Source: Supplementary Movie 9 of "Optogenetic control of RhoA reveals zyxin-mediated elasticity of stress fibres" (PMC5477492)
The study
The authors use light to switch on the small GTPase RhoA in a chosen part of adherent fibroblasts, and combine this with live imaging, traction force measurements and physical modelling to study how contractile forces are generated and transmitted and how stress fibres behave mechanically. Blue light (405 nm) recruits a RhoA-activating GEF domain (from LARG) from the cytosol to a membrane anchor; recruitment is reversible when the light stops.

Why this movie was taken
It follows zyxin, a mechanosensitive protein known from earlier work to be found at focal adhesions and on stress fibres. The cell is an NIH 3T3 mouse fibroblast expressing mCherry-zyxin (shown in greyscale; brighter means more zyxin), imaged by spinning-disk confocal microscopy. It is a single panel. White boxes mark the illuminated region while activation is on. The standard protocol is one frame every 20 s: about 15 min before activation, 15 min of local activation, 15 min after. The printed clock is min:sec, running from 00:00 to 45:20. Scale bar 10 µm.

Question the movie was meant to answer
Does the distribution of zyxin change when RhoA is activated locally and after activation stops, and if so, where in the cell?

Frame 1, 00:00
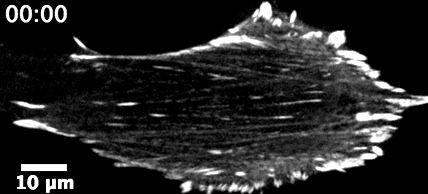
This resting NIH 3T3 fibroblast is pulling on its substrate through contractile actin–myosin bundles, the stress fibres, anchored at focal adhesions where integrins couple actin to the matrix. Zyxin concentrates at the outer ends of the cell, in elongated adhesions crowding the broad, convex end and the lower edge, with a few at the tapered end. Faint zyxin-bearing fibres run along the cell's long axis between them, so the main axis of tension probably runs the same way. Short, bright streaks parallel to these fibres under the cell body are probably ventral adhesions, and a strong bundle lines the concave upper edge, as expected where a free edge is held taut between anchor points.

From other work, zyxin exchanges between cytosol and these structures within seconds to minutes, and its binding depends on tension; at strained or torn fibre sites it recruits α-actinin and VASP to reinforce actin. RhoA raises that tension by activating ROCK, hence myosin II, and formins, which polymerise actin. The experiment will ask whether a local rise in RhoA shifts zyxin between adhesions and fibres, and whether it reverts. No activation box is present, so this is baseline; the brightest adhesions look saturated, which could hide further gains there.

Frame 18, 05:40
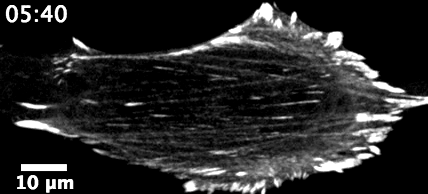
Without any RhoA activation (no box yet), the fibroblast keeps its overall shape and axis of tension while it remodels individual anchors. At the upper corner of the tapered end, where the concave edge bundle terminates, the cell builds a cluster of small adhesions: faint zyxin spots are evident by 02:00 and become a fan of short streaks by 05:40. Their gradual brightening and elongation suggest new contacts maturing as actin bundles pull on them, probably beneath a thin lamella spreading there, though the membrane is not labelled.

Nearby, the narrow adhesion at the tapered tip shortens slightly from its outer end, consistent with slow disassembly or inward sliding. Most large adhesions at the broad end and the ventral streaks stay in place, while the thick part of the concave-edge bundle loses some of its zyxin and looks more diffuse.

This baseline matters: adhesion growth and modest zyxin redistribution happen spontaneously over minutes, so a RhoA effect must be larger, or localised and timed to the light.

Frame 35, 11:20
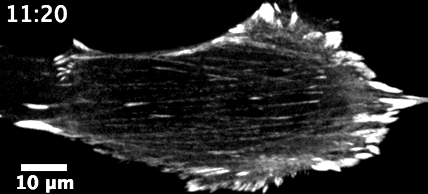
Still without RhoA activation, the fibroblast keeps turning over its anchors while its shape and main stress-fibre axis hold. The new adhesions at the corner of the tapered end have matured: zyxin accumulates steadily and the fan becomes thicker, brighter streaks, as expected if the attached actin bundles keep loading them. The tip adhesion below continues to shorten from its outer end, by another 1–2 µm, while a faint ventral streak nearby disappears.

At the broad end, several adhesions around the point creep inward or extend at their inner ends by under a micrometre. The ventral streaks stay in place, which argues against stage drift and suggests slow sliding under tension. The block-like adhesion just below loses zyxin at its inner end. From about 10:20, faint zyxin spots appear just beyond the upper part of this edge, probably nascent contacts under a small protrusion.

The thick part of the concave-edge bundle loses more zyxin, possibly through falling local tension or bundle remodelling.

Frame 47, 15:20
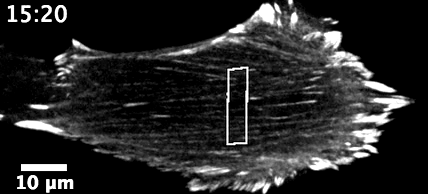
The fibroblast withdraws its pointed broad end before RhoA activation can account for it. The thin zyxin-bearing tail at the point shortens by about 3 µm, fastest around 12:00–13:20. The adhesions behind it slide inward by roughly 1 µm while staying bright and elongated. Nearby ventral streaks creep the same way by less. This suggests that baseline contraction is outpacing anchorage at the point, with the tail's attachment probably releasing or disassembling at its outer end. At the opposite, tapered end the large lower adhesion and the fan hold, but the narrow tip adhesion recedes by another micrometre or so.

Elsewhere, the spots beyond the upper part of the broad end consolidate into a short streak, consistent with adhesion maturation. A ventral streak near mid-cell fades.

The activation box, absent at 15:00, now spans the mid-cell stress fibres, away from the major adhesions. Zyxin inside it is no higher than on either side, and if anything slightly lower. Until now, zyxin marks on the fibres toward the tapered side have shifted by less than about 0.5 µm overall, whereas those on the broad-end side already creep inward. Any pull by RhoA must be judged against that asymmetric baseline.

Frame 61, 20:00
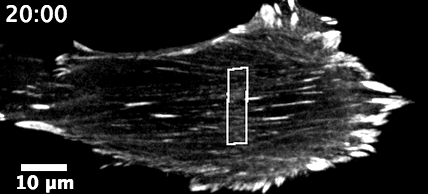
The fibroblast's stress fibres now contract toward the RhoA-activated strip. Zyxin marks on the fibres start moving within the first minute or so of light and converge from both sides, by about 1.7 µm from the tapered side and 1.4 µm from the broad side by 20:00, at some 0.35 µm/min. The marks on the tapered side had been nearly still before the light, and opposite motion on the two sides rules out stage drift. Active RhoA probably drives myosin to shorten the lit segment and stretch the fibres outside it.

Zyxin follows inside the box: it stays near baseline to about 16:40, is half way up by 18:00 and reaches about three times its starting signal by 20:00, as a diffuse, weakly fibrous haze. The delay of a minute or two after the motion fits zyxin joining a strained or newly built actin network, rather than binding directly downstream of RhoA.

Beyond the box, zyxin roughly doubles in the ventral streaks on both sides, from about 16:00–17:00, as expected if they are adhesions loaded by these fibres. A slight focus shift toward the ventral surface could add to this but could not move fibres toward the box. New streaks also appear at the tapered end and along the lower edge, probably new contacts. The large peripheral adhesions mostly hold, so the cell's ends are not visibly pulled in.

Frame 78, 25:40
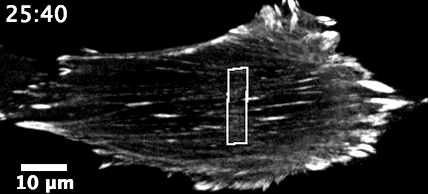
The fibroblast keeps contracting toward the lit strip, but more slowly. Zyxin marks on the fibres advance by another 0.9 µm from each side, about 0.15 µm/min, less than half the early rate. Slowing under steady light suggests that the rising tension in the stretched fibres is coming to balance the contractile force.

Zyxin in the strip peaks around 20:20–22:00 and then declines by about a fifth. Its neighbours fade in parallel, so the strip holds at roughly twice their level and the loss may be partly bleaching. The ventral streaks beside the box keep the zyxin they gained but get no brighter. Some slide: a long streak on the broad-end side creeps about 1 µm toward the box and a small one on the tapered side moves almost 2 µm, while the large streak on the tapered side stays put.

At the upper corner of the tapered end, the oblique outer spike withdraws toward the concave edge, mostly between about 22:40 and 23:40, and the fan below loses one of its streaks, suggesting that these contacts are letting go. The uppermost adhesions at the broad end become dimmer and more frayed. RhoA-driven tension could contribute, but similar turnover preceded the light. At the point, a thin zyxin-bearing strand now extends outward toward a small spot, perhaps renewed protrusion or contact with a neighbour's process.

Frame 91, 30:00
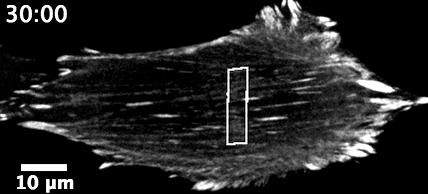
The fibroblast approaches a mechanical steady state under continued RhoA activation. Zyxin marks on the fibres advance only another 0.3 µm from the tapered side and 0.5–0.7 µm from the broad side, bringing the total since light onset to about 3 µm nearest the box on each side. The pull weakens with distance on the tapered side, to about 1 µm some 25 µm from the box, as expected of fibres that are stretched and anchored along their length. Zyxin in the strip is now level, so binding and exchange are probably balanced.

A large ventral streak on the broad-end side slides about 1 µm toward the box at both ends, which fits a sustained pull on an adhesion. Streaks on the tapered side hardly move but lose about a quarter of their zyxin.

At the point, the cell gains ground outward. The distal spot enlarges and brightens early in the interval, a small streak grows just below the strand from about 27:00, and a faint veil of signal fills in along the flanks of the point. This suggests protrusion with maturing contacts, although the distal spot may belong to a neighbour. The large adhesion on the lower tapered edge starts to recede at its outer end, by about 1 µm, and an adhesion on the lower broad edge shrinks. Because turnover preceded the light, these distant losses cannot be assigned to RhoA; the haze and the fibre flow are the clearest local effects.

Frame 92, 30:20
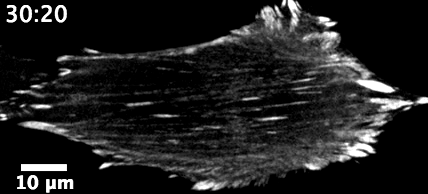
Local RhoA activation has just ended, as the box is gone, but the fibroblast has not yet visibly relaxed. Its stress fibres stay where the contraction carried them, about 3 µm toward the strip from each side, with no recoil. The zyxin haze still marks the formerly lit strip, clearest in its lower half, and blends into the fibres on either side. The whole cell is about a tenth dimmer in this single frame, so a small early loss of zyxin cannot be read from it.

Zyxin itself can exchange quickly, so its retention after at most 20 s suggests that its binding sites are still there. Probably the GEF has yet to leave the membrane fully, RhoA-GTP and phosphorylated myosin are still decaying, and any newly built actin needs longer to disassemble.

With the outline gone, one ventral streak on the broad-end side is seen to reach about 1 µm into the strip; the box edge had hidden that end, so this is not new growth. This frame serves as the starting point for recovery: if the haze and the displaced fibres depend on continued RhoA signalling, the first should fade and the second should move back over the coming minutes.

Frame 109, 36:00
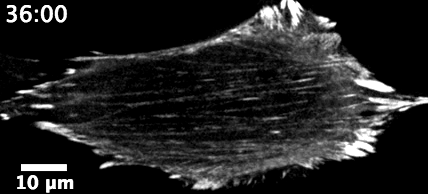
The fibroblast relaxes locally once RhoA activation stops. From about 31:00 the zyxin marks on the fibres reverse and move away from the strip, by about 0.8 µm on the tapered side and 0.3 µm on the broad side by 36:00, out of the 3 µm carried in. Inward motion that stops and partly reverses suggests fibres with an elastic component springing back as myosin tension falls. The haze loses about half of its excess by 32:00–32:40 and barely stands out by 36:00. The ventral streaks on both sides drop to roughly half their zyxin by 33:20–34:40, as expected if adhesions are unloaded, although a small focus change could contribute.

As the haze fades, zyxin gathers in a short row of discrete foci on neighbouring parallel fibres at the lower end of the former strip and just below it, from about 31:20, brightest around 33:20. In other fibroblasts zyxin collects like this at stress-fibre strain sites and disperses within about 10 min (PMC3749209). Here the foci could be segments straining as the fibres re-lengthen, but without an actin marker, new contacts or compacted actin are also possible.

The tapered end now withdraws: the large adhesion on its lower edge loses its outer 3–4 µm, and the upper corner sheds its outermost contacts. Part of the lower broad edge also pulls inward, leaving fine streaks outside. Most large broad-end adhesions persist.

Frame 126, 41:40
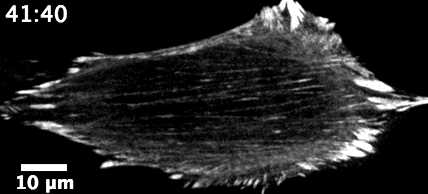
The fibroblast completes its local recovery in zyxin but only partly in fibre position. The last trace of haze in the formerly lit strip fades by about 38:40, and the row of foci at its lower end disperses by about 40:00, leaving ordinary fibres. This supports a response that needs continued RhoA signalling. The fibre marks on the tapered side drift back another 0.3–0.4 µm and then slow, while those on the broad side have stopped recoiling, so the return is incomplete. The remaining offset may reflect remodelled fibres, or on the broad side the inward creep that was present from the start. A ventral streak behind the point dims after about 39:40, but it lies far from the box and is probably ordinary turnover.

Along the lower edge, the fine streaks left outside the withdrawn margin gain zyxin and become a comb of short, separate adhesions, while the broad patch beside them breaks up. This suggests renewed protrusion with young contacts maturing under load; a thin process also appears there by 41:40. Faint signal beyond the lower broad-end adhesions from about 39:40 may mark another thin protrusion.

At the tapered end, withdrawal gives way to slight regrowth: the contacts on the upper flank brighten and one lengthens, and faint zyxin reappears 1–2 µm beyond the receded end of the lower adhesion from about 39:00. The uppermost broad-end adhesions keep fraying.

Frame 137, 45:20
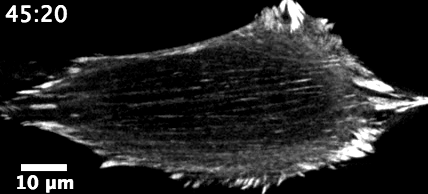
The fibroblast ends the recording with its local zyxin response reversed: about 15 min after activation ended, zyxin shows no haze in the formerly lit strip, where continuous fibres and short ventral streaks match their neighbours. The mechanical recovery is less complete. Zyxin marks on the tapered side have moved back about 1–1.5 µm of the 3 µm they were carried in, and those on the broad side only about 0.4 µm before resuming a slow inward creep. The fibres therefore behave as partly elastic, with some lasting displacement that this cell's baseline creep may explain on the broad side. No gap or break is visible in them.

Anchor remodelling continues at the edges. The comb of young adhesions along the lower edge gains zyxin and several teeth thicken, consistent with maturation as actin bundles load them. The lower adhesion of the tapered end extends a thin zyxin-bearing tip outward by another 1–2 µm, recovering most of the length it lost after the light. The large lower broad-end adhesions split into more distinct streaks, probably as individual bundles separate or zyxin is lost between them. Faint signal spreads along both flanks of the point, more evident from about 44:00, suggesting thin protrusions, while the large adhesions there hold. Similar turnover preceded the light, so these edge changes are probably ordinary remodelling.

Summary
This NIH 3T3 fibroblast balances contractile stress fibres against integrin adhesions, and zyxin marks both in a tension-sensitive way. Before activation, its anchors already turn over: a fan of adhesions matures at the tapered end by 11:20, the concave-edge bundle loses zyxin, and the broad end's point retracts about 3 µm, fastest around 12:00–13:20.

RhoA activation begins shortly before 15:20. Within about a minute, zyxin marks on the fibres flow toward the strip from both sides, fast at first and then slowing, to about 3 µm by 30:00. Zyxin in the strip rises about threefold as a haze, half way by 18:00 and peaking around 20:20–22:00, then eases to a level about twice its flanks. Ventral streaks on both sides roughly double. RhoA probably acts through myosin contraction and actin assembly, pulling on fibres and their adhesions and creating zyxin-binding sites.

When the light stops, nothing has relaxed at 30:20. From about 31:00 the fibres move partly back, the streaks lose about half their zyxin by 33:20–34:40, and the haze halves by 32:00–32:40 and is gone by about 38:40. A row of zyxin foci appears at the strip's lower end from 31:20 and disperses by about 40:00. Throughout, adhesions at the cell's edges keep forming, splitting and disappearing: the lower tapered adhesion loses 3–4 µm by 36:00 and regrows most of it by 45:20, while a comb of young contacts grows along the lower edge.

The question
Yes: zyxin rises on or among the stress fibres inside the activated strip and falls back after activation stops. The movie answers this clearly for the direction, place and reversibility of the change in this cell. Relative to its flanks, the strip goes from slightly dimmer (15:20) to about twice as bright (20:00–30:00) and back to near level (38:40 onward). Signal is read from a display-scaled movie of one cell, so the fold change is approximate.

Zyxin also rises and falls in ventral streaks beside the box, in time with the light; focus may contribute. Changes at the large peripheral adhesions resemble baseline turnover, and saturation could hide gains there, so a net transfer of zyxin between adhesions and fibres is not established.

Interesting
First, the fibres flow toward the strip under light and partly flow back afterwards: about 1–1.5 of 3 µm on the tapered side, less on the broad side. This looks like contraction of partly elastic fibres. In the study's movie of myosin light chain in a zyxin-null cell, fibres also flow in but show almost no return, so zyxin may be needed to keep fibres elastic. Confidence: high for the flow, moderate for elasticity, low for zyxin's role from single cells. Test: compare recoil in many null and rescued cells.

Second, zyxin forms a diffuse haze during light, but discrete foci appear on parallel fibres at the strip's lower end just after it, lasting several minutes like reported strain sites (PMC3749209). Relaxing fibres may strain where contracted and uncontracted segments meet. Confidence: moderate for the pattern, low for the cause. Test: image actin, α-actinin and vinculin with zyxin, looking for actin thinning without vinculin.

Third, ventral streaks beside the box brighten from about 16:00–17:00, and several dim together after the light. In the study's vinculin movie, traction also rises on both sides of the lit strip and later falls. Fibres may carry tension quickly to adhesions several micrometres away. Confidence: moderate, because new streaks also appear far off and focus may have shifted. Test: add a focus reference, measure traction with zyxin, and cut fibres between the box and the streaks.

